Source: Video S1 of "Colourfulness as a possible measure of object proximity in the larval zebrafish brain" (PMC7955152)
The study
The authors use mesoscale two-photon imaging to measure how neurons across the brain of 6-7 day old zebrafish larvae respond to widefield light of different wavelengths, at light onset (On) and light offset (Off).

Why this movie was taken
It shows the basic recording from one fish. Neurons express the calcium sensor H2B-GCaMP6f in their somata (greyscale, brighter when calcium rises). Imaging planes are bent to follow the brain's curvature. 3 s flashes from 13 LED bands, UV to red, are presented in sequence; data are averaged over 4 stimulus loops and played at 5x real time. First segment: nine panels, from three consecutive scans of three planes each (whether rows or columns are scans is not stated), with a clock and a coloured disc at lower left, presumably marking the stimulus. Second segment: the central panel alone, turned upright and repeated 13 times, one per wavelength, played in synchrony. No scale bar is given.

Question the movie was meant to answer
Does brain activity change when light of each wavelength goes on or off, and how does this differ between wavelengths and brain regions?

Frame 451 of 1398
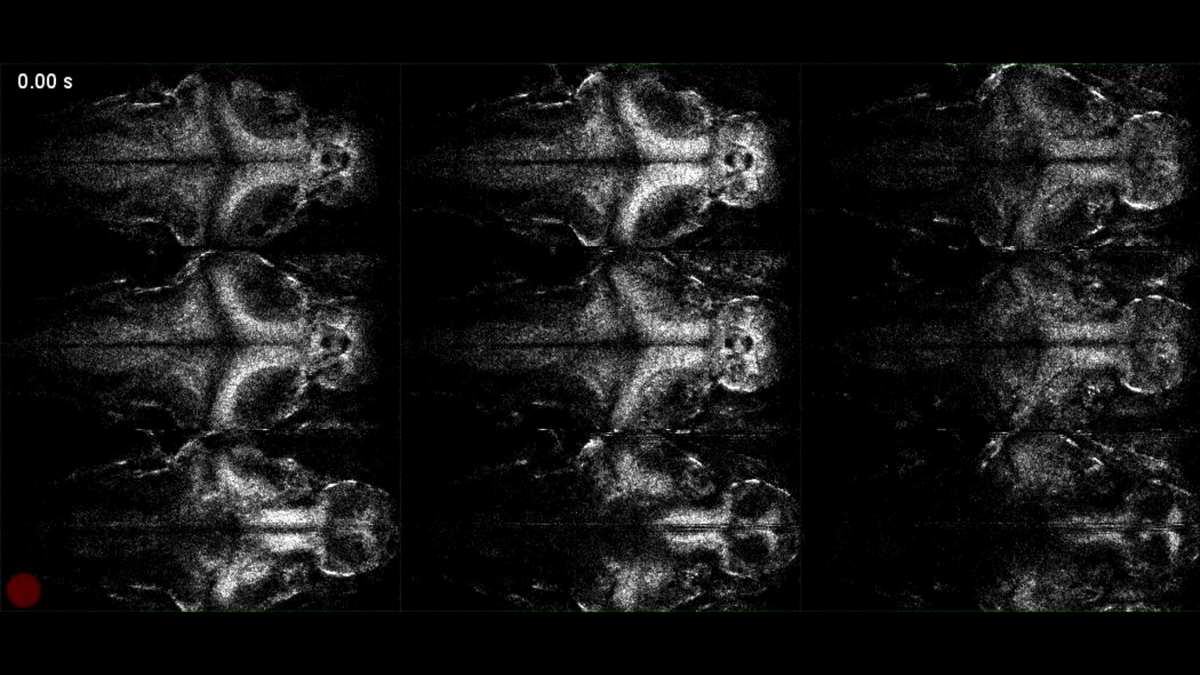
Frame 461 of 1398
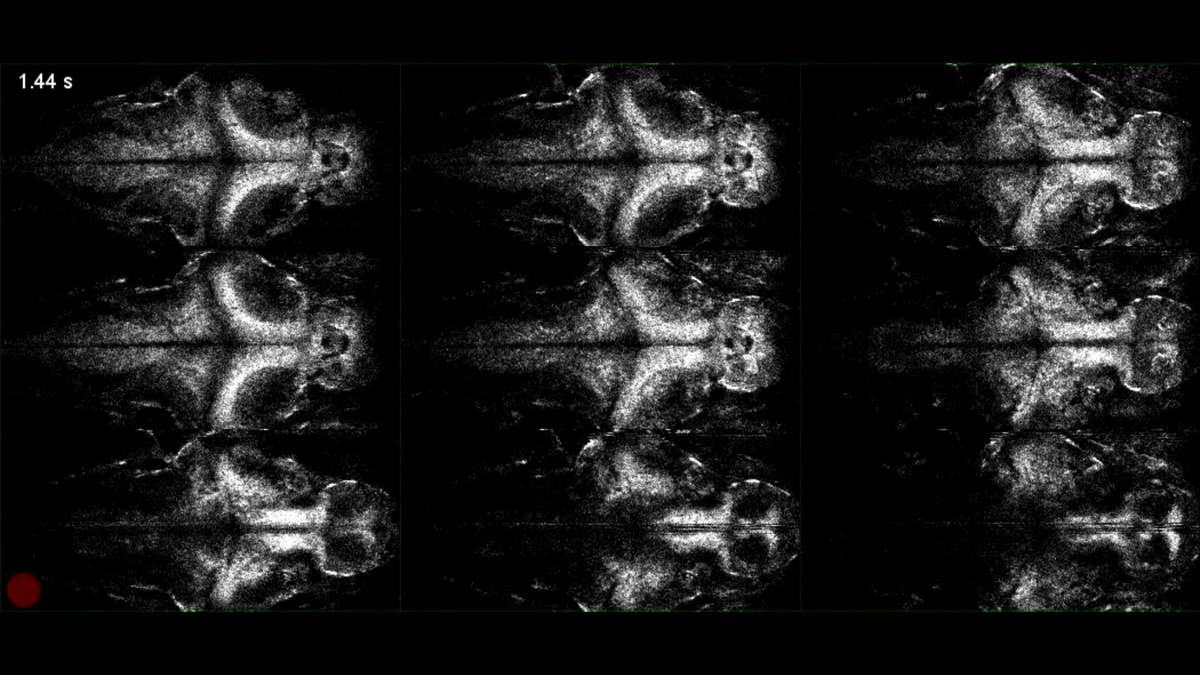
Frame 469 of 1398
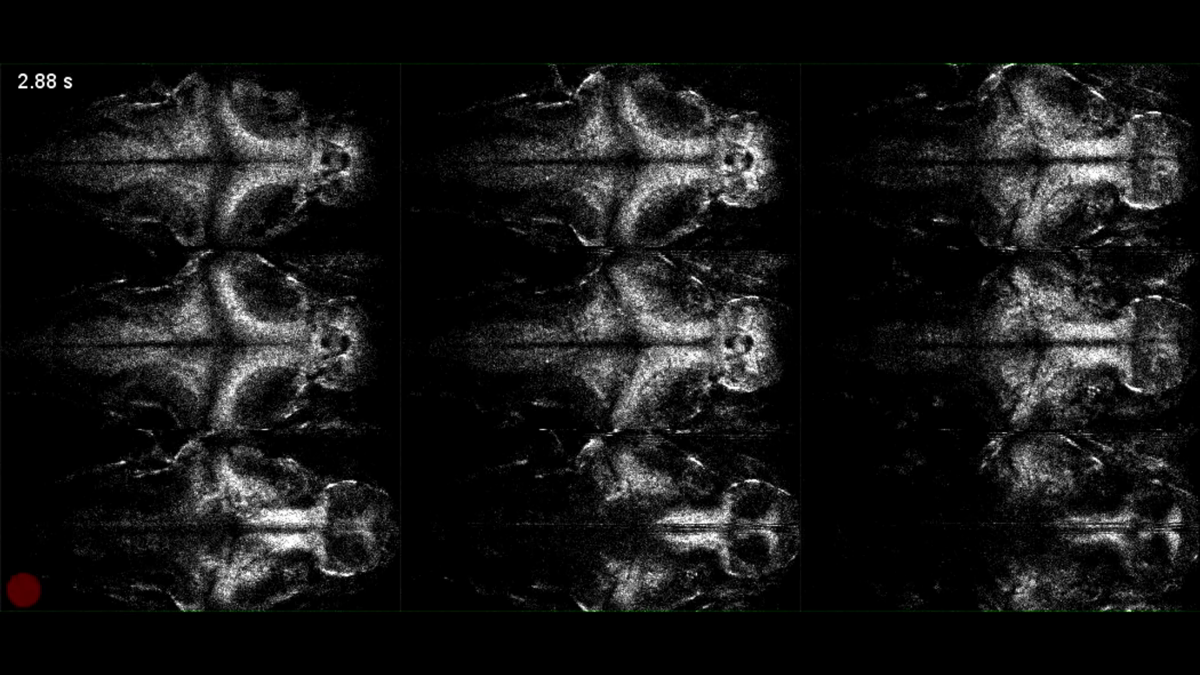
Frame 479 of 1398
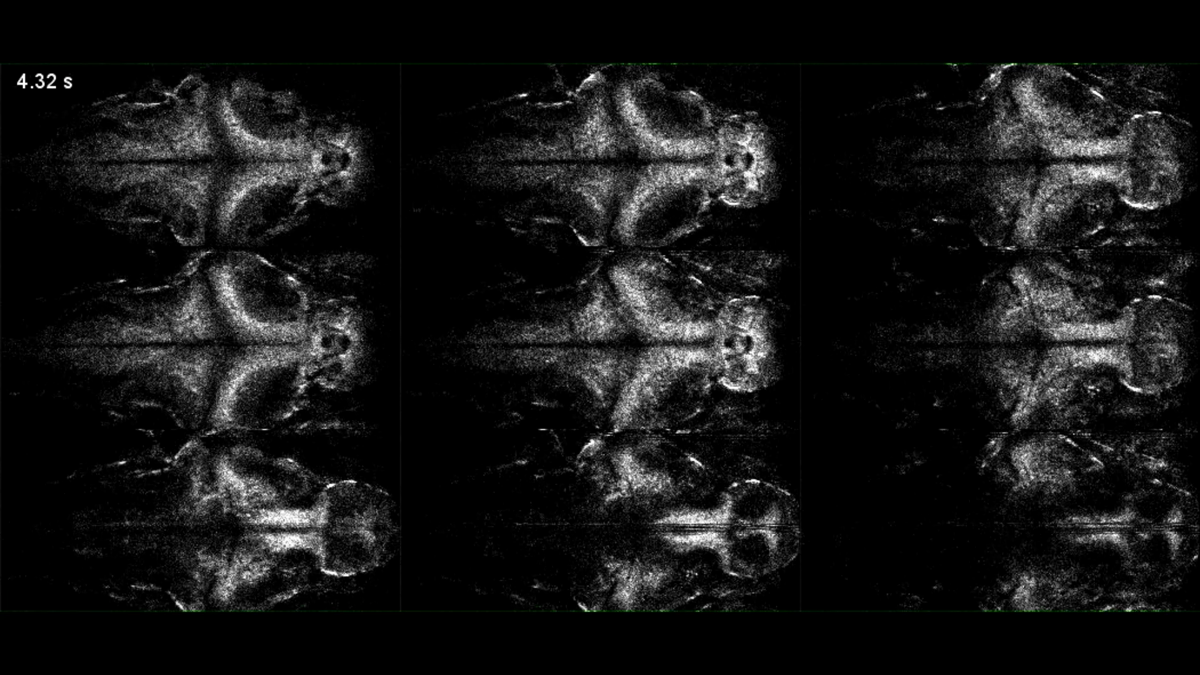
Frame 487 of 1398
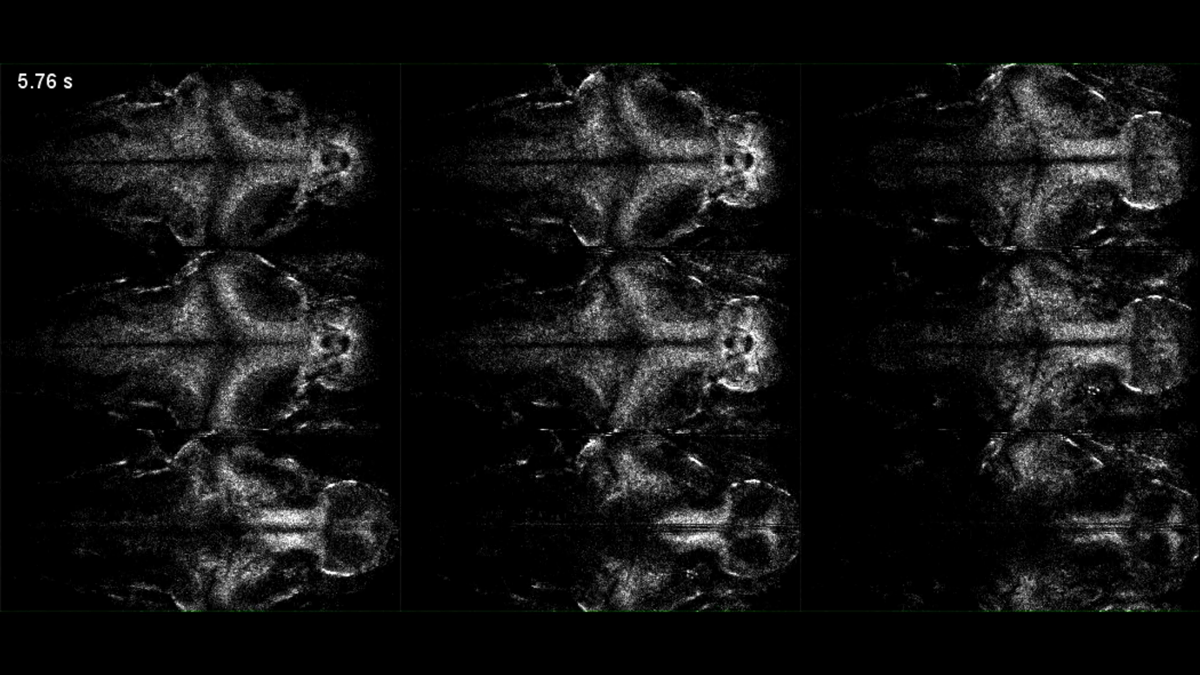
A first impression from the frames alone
Three neighbouring red bands evoke three different response types: mainly On, almost none, then On with a large Off. The first red raises midbrain calcium and leaves only a pause in the decay at offset. Calcium falls straight through the second red flash. The third red gives a modest On rise and then a larger Off response, seen in every set of planes and again in the aligned plane. The caption groups red and orange as On-Off, which hides this. Neighbouring long wavelengths should drive mostly the red-sensitive cones, so a simple change in sensitivity would scale one response rather than change its type. Inference: On and Off circuits may differ in threshold or cone weighting and cancel at the second red. Intensity, flash order or the special first position in the loop could also explain it.

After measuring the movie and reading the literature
Colour labels in fish-brain movie probably one late
The three different responses to three reds are visible in this one fish's movie, but the paper's own traces match the movie better if its colour markers are one flash (6 seconds) out of step, so the odd red sequence is probably a labelling artefact, although the raw stimulus record that would settle it could not be seen.

The test that would settle this, the raw stimulus marker, could not be run. What follows is inference from matching waveforms in one fish.

The first reader described the pixels correctly. In 9 of 9 panels (three scans), midbrain calcium rises strongly under the first red disc, falls straight through the second, and under the third rises a little and then more at offset. In each scan 97-98% of responsive blocks rise under disc one, 1-2% under disc two, and 73-97% show an Off response after disc three. Saturation and repeated frames do not explain it.

The doubt is which light caused each response. In 13 fish the paper plots a small On at 646 nm, small On and Off at 626, mostly Off at 611, a large On at 584, and On again from 420 nm downwards. Under the movie's labels 646 is large, 626 silent, 584 lacks its On, and 420 is Off-dominated.

Three example cells in Fig S1D appear to come from the same fish. With slot 1 left out, their mean fits best at exactly +6 s in 9 of 9 panels (r 0.74-0.88, against 0.40-0.58 as labelled) and in 1,188 of 1,197 blocks, robust to the decay constant. Blocks share signal, so this is three scans, not a thousand replicates. Figure cells and figure population agree at zero lag.

Several results weaken this. Used singly, only one of three cells gives +6 s both with and without slot 1. The 13-fish trace prefers +6 s in 9 of 9 panel means but only 868 of 1,197 blocks, with 208 preferring the given labels, and the margin vanishes in two scans when slots 1, 4 and 5 are dropped. Polarity alone slightly favours the given labels in scan 3. Even after shifting, the 646 nm On is missing and the 584 nm On is small. I digitised the figures by eye after suspecting the shift.

A possible cause, untested, is that averaging began at recording start: Methods record 6 s before the stimulus, and every scan starts above where it ends. Slot 1 would then mix start-up with the previous loop's 365 nm flash.

The proposed On/Off cancellation gains no support: blocks biased either way are equally silent in slot 2, though blocks can mix cells.

I conclude that a label offset is likely (about 0.75), with correct labels and a contaminated first slot next (0.18). A modest real difference among the reds is already plotted in the paper. What is left as new is a caution about this movie's labels.

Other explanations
(1) Labels correct; slot 1 contaminated by recording start or first position; remaining differences are fish-to-fish or selection of example ROIs: about 0.18. For: jump at frame 451 in 3 of 3 scans; 208 of 1,197 blocks fit the population better as labelled; population match is nearly as good unshifted. Against: same-fish traces match at +6 s in 9 of 9 panels.
(2) Labels correct and a real change of On/Off type across 646, 626 and 611 nm (first reader): about 0.05. For: seen in 9 of 9 panels. Against: 13-fish and same-fish traces do not show it under these labels; On-biased, mixed and Off-biased blocks are all near zero in slot 2 (On .14/.11/.13, Off .14/.13/.18 of maximum), so cancellation gets no support, though a block can mix cells.
(3) The figure rather than the movie is mislabelled: about 0.02. Its traces are aligned to an embedded marker.
(4) Unequal red power or order adaptation would not produce one lag across the whole loop. Related retinal work set the ten longest LEDs to equal power and found ordered and random sequences similar (PMC8669161); that the brain study used those powers is inferred.
(5) Saturation or repeated frames: excluded.

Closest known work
Nearest: PMC7955152 (source, opened in full): plots On and Off for all three reds in 13 fish; the only thing left as new is the probable 6 s label offset in its Video S1, a data-presentation point, not biology.
PMC8669161 (opened, passages): bipolar cells, closely related 13-LED sweep; some clusters change transience or polarity with wavelength, order control negative; retina, and no silent middle red in the passages read.
PMC7694941 (opened, passages): whole-brain imaging with four LEDs, one red; order had little effect.
PMC7416113 (opened, passages): ganglion cells, four LEDs; no neighbouring reds.
Five searches found no report of the offset.

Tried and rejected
LED leak into dark background as an independent label: display is thresholded, uninformative. Spatial map of slot 1: resembles UV On (0.73-0.84) and also green Off (up to 0.83), so it does not identify the slot-1 light. On/Off cancellation in slot 2: no class responds. Montage as replicate: same data. Population trace as sole test: too weak, no margin in scans 1 and 2 once slots 1, 4 and 5 are dropped. Single ROIs as templates: only 1 of 3 gives +6 s both with and without slot 1.

